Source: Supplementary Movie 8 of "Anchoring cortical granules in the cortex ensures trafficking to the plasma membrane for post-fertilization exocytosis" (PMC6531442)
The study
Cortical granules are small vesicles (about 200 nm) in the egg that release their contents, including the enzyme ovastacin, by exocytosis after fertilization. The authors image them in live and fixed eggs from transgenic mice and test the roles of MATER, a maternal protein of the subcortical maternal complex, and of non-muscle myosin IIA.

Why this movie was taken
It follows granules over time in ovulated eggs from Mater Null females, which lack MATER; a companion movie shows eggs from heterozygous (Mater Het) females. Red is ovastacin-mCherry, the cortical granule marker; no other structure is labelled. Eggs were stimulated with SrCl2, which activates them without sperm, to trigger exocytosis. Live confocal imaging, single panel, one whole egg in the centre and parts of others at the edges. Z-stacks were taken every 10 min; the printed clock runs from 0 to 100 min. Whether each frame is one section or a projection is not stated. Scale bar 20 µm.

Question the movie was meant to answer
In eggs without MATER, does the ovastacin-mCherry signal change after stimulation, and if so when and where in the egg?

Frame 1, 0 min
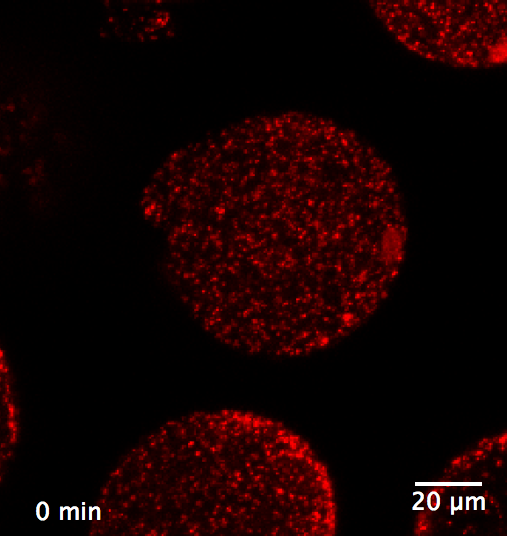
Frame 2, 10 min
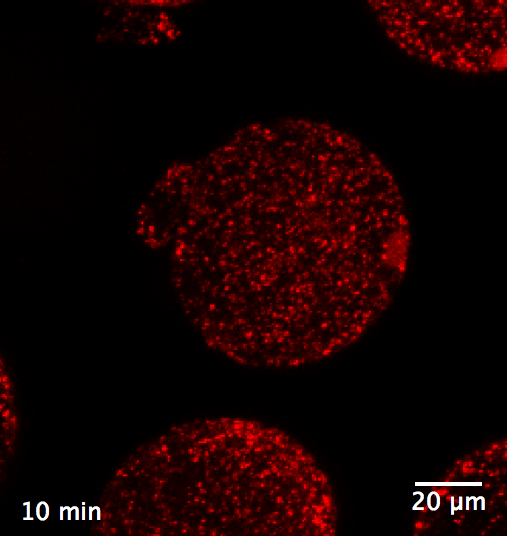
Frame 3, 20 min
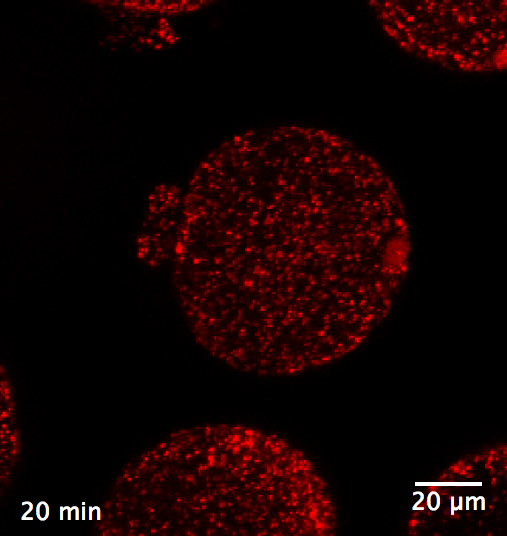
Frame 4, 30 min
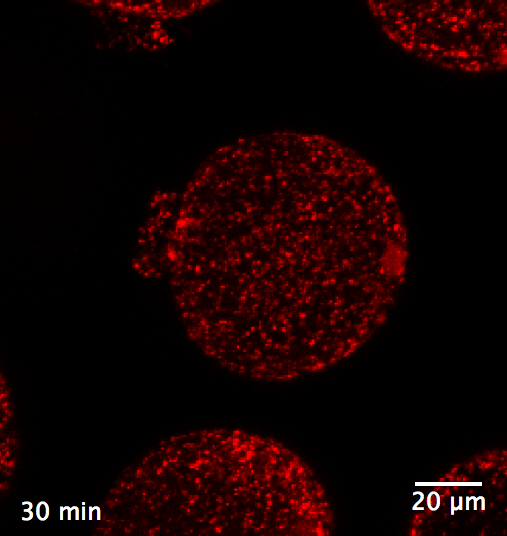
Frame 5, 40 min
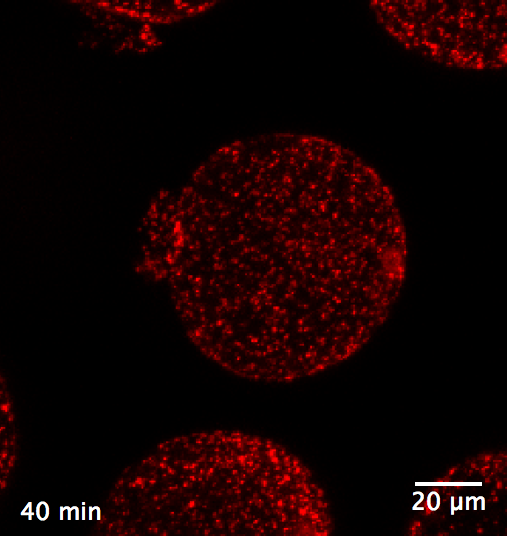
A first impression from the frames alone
A smooth, puncta-free ovastacin-positive body persists under the cortex. Seen: a homogeneous patch, about 7 by 12 µm, flush with the edge and without resolvable puncta, persists for 100 min. Its outline is less clean at 40 and 90 min and is sharp again at 50 and 100 min. It is far larger than a 200 nm granule, and the background does not explain it. Inference: it could be ovastacin held in a swollen secretory or ER-derived compartment, a giant fused granule, a lysosomal store or an aggregate. It does not visibly empty after stimulation. A second example makes a chance clump less likely, but two cases do not show a link to MATER loss or to the pole opposite the bulge.

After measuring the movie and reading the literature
Large smooth body under egg surface never empties
In the one complete egg filmed without MATER, a smooth body about 7 by 10 micrometres, glowing in the channel for a secreted enzyme, sat against the egg surface in all 11 frames over 100 minutes of activation; what it is has not been tested.

What this body is has not been tested: the movie has no lysosome, ER or DNA label, no mCherry-free control and no z-stack. What follows separates what is seen from what is guessed.

Mouse eggs store ovastacin in granules of about 200 nm and release it on activation. Without MATER, granules scatter and release is delayed. In the one complete Mater Null egg filmed there is also a far larger, smooth body against the surface. It is seen in 11 of 11 frames, measures about 8-12 by 5.5-8.5 µm depending on threshold, and moves with the egg. Its median is about 2.5-4 times that of deep cytoplasm, and its 10th percentile exceeds that of every box at the same depth in that egg. Its CV is 0.13-0.26 against about 0.6; two- to three-fold denser packing of ordinary granules would give 0.38-0.47.

Several results limit this. A brightness-only detector also marks larger areas in the bottom egg. The body's area falls from 44 to 35 µm². Its signal drops 11% while median cytoplasm drops 30%, but from first to last frame bright puncta fade as little as the body (0.85 against 0.87). So it does not empty, but selective retention is not shown. The second body, in a neighbour, is cut off by the frame.

'Smooth' does not mean free of vesicles: pixels were 0.593 µm. Mouse eggs carry endolysosomal assemblies up to 7-8 µm, ellipsoidal, under the membrane and away from chromosomes, lasting into the zygote. I infer, at about 40%, that this is one, holding ovastacin-mCherry or its stable tag. Against this, it is somewhat large, and growing oocytes showed no overlap with EEA1. Autofluorescent lipid aggregates, known in Mater mutant oocytes, and an ER inclusion are live rivals. A spindle or tangential cut fits less well.

The Het movie shows no body of this size (0 of 1), but its background is clipped. A hazy body of about 4 µm there ranks top in 4 of 9 frames. This supports no claim about MATER.

I found no mention of the body in the paper passages read; the panel showing this experiment, Supplementary Fig. 6d, could not be displayed. Searches found no ovastacin in such assemblies. Deciding tests: non-transgenic Mater Null eggs in the same channel, and LAMP1 and ER labels in Null and Het eggs.

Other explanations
1. Autofluorescent lipid or lipofuscin aggregate, about 22%. For: Mater tm/tm GV oocytes show brown aggregates identified as lipid-droplet clusters, with about 7-fold more lipid-droplet volume; it would not empty on activation. Against: not shown to fluoresce red. Needed test: non-transgenic Mater Null eggs; not available.
2. ER-derived or secretory inclusion, or misfolded ovastacin-mCherry, about 20%. For: the protein passes through the ER. Against: no such body in the passages read; ER volume unchanged in Mater mutant GV oocytes. Needed test: ER label; not available.
3. MII spindle or its ER-rich surround, about 9%. For: cortical, granule-free, broad. Against: stays put for 100 min after strontium, lies nearly opposite the bulge (presumed polar body; no DNA label), and is brighter than cytoplasm although a spindle should exclude a luminal protein (inference).
4. Tangential cut, fold or overlying fragment, about 6%. Against: compact, at nearly the same place on the egg in 11 of 11 frames, with a sharp inner border; the legend calls these optical sections. Needed test: the z-stack; not available.
5. Giant fused granule or cluster of ordinary granules, about 3%. Against: brightness and CV do not fit two- to three-fold denser packing; it does not discharge.

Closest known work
Nearest: PMC11913445 (opened), ELYSAs in mouse oocytes. Same: up to 7-8 µm, spherical to ellipsoidal, under the membrane, persisting after fertilization. Differs: labelled with LAMP1/RAB5/RAB7; no ovastacin or cortical granule cargo in the passages read. What is left as new: possible ovastacin-mCherry signal in such a body, kept through strontium activation, seen in one egg and unlabelled.
PMC13373198 (opened): ELVAs and proteasome loss; no ovastacin in the passages read.
PMC5293279 (opened): same transgene; ER/Golgi overlap, no EEA1 overlap in growing oocytes; no giant body in the passages read.
PMC2935378 (opened): Mater mutant GV oocytes with lipid-droplet aggregates; no ovastacin marker.
PMC6310882 (opened): strontium-induced granule release with lectin; no such body in the passages read.
PMC11338593 (not opened; search result): commentary on ELYSAs.

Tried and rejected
Ordinary granules packed 2-3 times more densely: rejected; many small dim vesicles not rejected. Noise or compression: rejected, 11 of 11 frames, above all boxes at the same depth. 
Absence in Het: not claimed. Movie 7 is clipped (93-95% zero pixels deep in the egg, frames at 0-30 min). Subtracting an offset from Movie 8 leaves the body visible, but I chose that offset and it was milder (78-87% zeros), so it only suggests that an equal body in the plane would have shown. 
Het small bodies: top-ranked in 4 of 9 frames (40-70 min, disk mean 61-98), not at 20, 30 or 80-100 min, where other rim signal ranks higher; later persistence is by eye only. 
Link to the pole opposite the bulge: not testable with one complete egg. 
Ovastacin or granule cargo in ELVAs: not found in searches; the original ELVA paper was not found in the search and not read.

